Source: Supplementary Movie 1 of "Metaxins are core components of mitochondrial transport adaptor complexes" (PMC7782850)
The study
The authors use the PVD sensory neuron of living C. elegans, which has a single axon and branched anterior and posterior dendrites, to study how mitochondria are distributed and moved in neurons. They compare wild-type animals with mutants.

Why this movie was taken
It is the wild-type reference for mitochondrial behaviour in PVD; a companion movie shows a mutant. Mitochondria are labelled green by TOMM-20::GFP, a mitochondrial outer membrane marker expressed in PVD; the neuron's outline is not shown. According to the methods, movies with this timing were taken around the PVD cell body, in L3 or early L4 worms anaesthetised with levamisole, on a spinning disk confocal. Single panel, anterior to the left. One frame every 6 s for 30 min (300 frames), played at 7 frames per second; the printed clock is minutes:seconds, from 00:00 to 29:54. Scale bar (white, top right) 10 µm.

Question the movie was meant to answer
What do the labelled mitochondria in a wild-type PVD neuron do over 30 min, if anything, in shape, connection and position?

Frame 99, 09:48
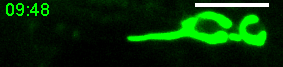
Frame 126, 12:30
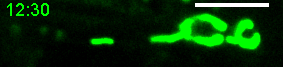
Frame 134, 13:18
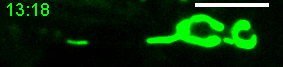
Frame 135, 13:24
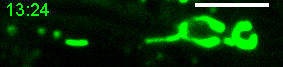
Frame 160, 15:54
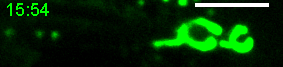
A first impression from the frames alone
A mitochondrial tubule stretches, is cut within one 6 s interval, and its distal third is exported whole. Frames: the tubule lengthens in steps to about 9 µm and is continuous at 11:48. At 11:54 it is a piece of about 3 µm and a stem of about 6 µm, with a gap that keeps widening. The piece moves anteriorly in bursts at nearly constant length and leaves the field by 14:54. No local narrowing is visible before the cut, though saturation could hide one. Inference: export from this soma may work by pulling out a tubule and cutting off its end, rather than by loading a pre-formed small mitochondrion. Established knowledge: tension-drawn tubules can be cut with DRP1's help in cultured cells (PMC10998583). TOMM-20 reports only the outer membrane, so the daughter could lack matrix.

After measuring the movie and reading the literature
Stretched mitochondrion sheds its tip, already reported
In one living worm neuron, a long mitochondrial finger stretches out of the cell body, loses its end within six seconds, and the freed rod travels away; this single event is real, but the source paper already describes, pictures and plots it.

What cannot be tested comes first. No motor, DRP-1 or matrix marker is in these movies, the display is saturated, and there is no second wild-type movie. The cause of the cut is therefore inferred, and the count is one event in one cell.

That event is real. From 08:30 a mitochondrial tubule extends in uneven steps from the perinuclear network toward the anterior dendrite, until it measures 8.2-8.9 µm from a fixed point at its neck. In every column tested from frame 104 to frame 119 the label is unbroken, with no dip at the future cut. Six seconds later there is a 3.1 µm rod and a stem, 0.8 µm apart. The gap reaches 7.8 µm by 13:18. The rod stays 2.7-3.2 µm long, moves in bursts and pauses, and is last seen at the left edge at 14:48. The only large focus change comes after the cut. Clipping could still hide a thin neck, and the tubule dims by about 10% just before the cut.

Most extensions here do not end this way. The tracker finds 11-15 outward excursions, or 5-6 under a stricter setting, and one ends in a cut. The stem then shortens by 1.9-2.3 µm in 36 s, more than the 1.35-1.49 µm of the largest uncut retraction. Over 6 s it is no faster than an uncut one. One case cannot show elastic recoil.

The mtx-2 movie shows no anterior extension (0 of 1). This is weak evidence, since the paper's plots put extension in only about 30% of wild-type movies.

The best explanation is a pulled-out tubule, divided and exported. The paper's genetics support motor coupling for extension, which falls in miro-1, mtx-2 and trak-1. They support the cut less directly: differences in fission and transport are not significant, and trak-1 keeps some anterior fission. A drp-1 picture shows one long tubule.

None of this is new. The text names extension, fission and transport and cites this movie. Fig. 1e is a montage of the event, with fission at 720 s. Supplementary Fig. 1c,d plot distance and speed up to that point. Supplementary Fig. 4c shows the same sequence in an mtx-1 animal. The authors themselves propose that motors pull and fission frees the end. A later worm study repeats the sequence, citing this paper, and cultured-cell work shows that force plus DRP1 and MFF suffices to cut tubules. What remains is a small, single measurement of stem shortening.

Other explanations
1) Two mitochondria already lying end to end that separated. For: clipping and the resolution limit could hide an abutment. Against: no dip at the future cut site in frames 104-119, and the tubule moved as one unit. About 6%. 2) False gap from focus or threshold. Against: 24-49 of 255 in the gap with saturated signal on both sides, a gap that widens for minutes, and a focus step 15 frames later. Under 1%. 3) Matrix-free or outer-membrane-only fragment. TOMM-20 cannot test it; the two parts end more than 15 µm apart, against a lasting link. About 5%. 4) Tensile rupture without fission machinery. For: the stem's 1.9-2.3 µm shortening in 36 s exceeds the largest elsewhere without a cut (1.35-1.49 µm). Against: its fastest 6 s step (0.81 µm) is only equalled, not beaten, by a retraction at frame 99 without a cut, and the paper's drp-1 long tubule suggests that machinery is needed. About 5%. Rivals 3 and 4 can overlap with the main explanation.

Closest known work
Nearest: PMC7782850 (source, opened): same cell, same event, same reading. Left as new: nothing beyond a measured stem shortening in one event. PMC10369933 (opened): says mitochondria leaving the C. elegans cell body usually extend first, then undergo fission and trafficking, citing the source; RIC-7 at the tip in 8/8 axon entries; differs in studying mainly the axon. PMC10998583 (opened): in cultured cells pulling force draws tubules that are cut with DRP1/MFF, some without matrix; not export from a neuron soma. PMC7904166 (opened): motors for PVD mitochondrial export; the passages read give no extension-fission sequence and credit KIF5 with most export, with dynein for anterior distribution. PMC6258764 (opened): MFF-dependent fission sets the size of mitochondria entering cortical axons. PMC7478960 (abstract only): KIF5B-driven tubulation.

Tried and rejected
Searched every column in frames 104-119 for a neck at the future cut: none, but clipping makes this weak. Checked repeated frames, drift and focus as causes of the gap: rejected. Looked for a second cut in this movie: none in the tip tracker, kymograph or frames viewed. Tested whether stem recoil is special: larger over 36 s than other retractions, not faster over 6 s. This corrects my first draft, which said equal retractions occur without a cut. Tried to track the posterior edge in the mtx-2 movie: range dominated by faint spots, not interpretable. A fixed excursion count was dropped because it depends on threshold (11-15, or 5-6).

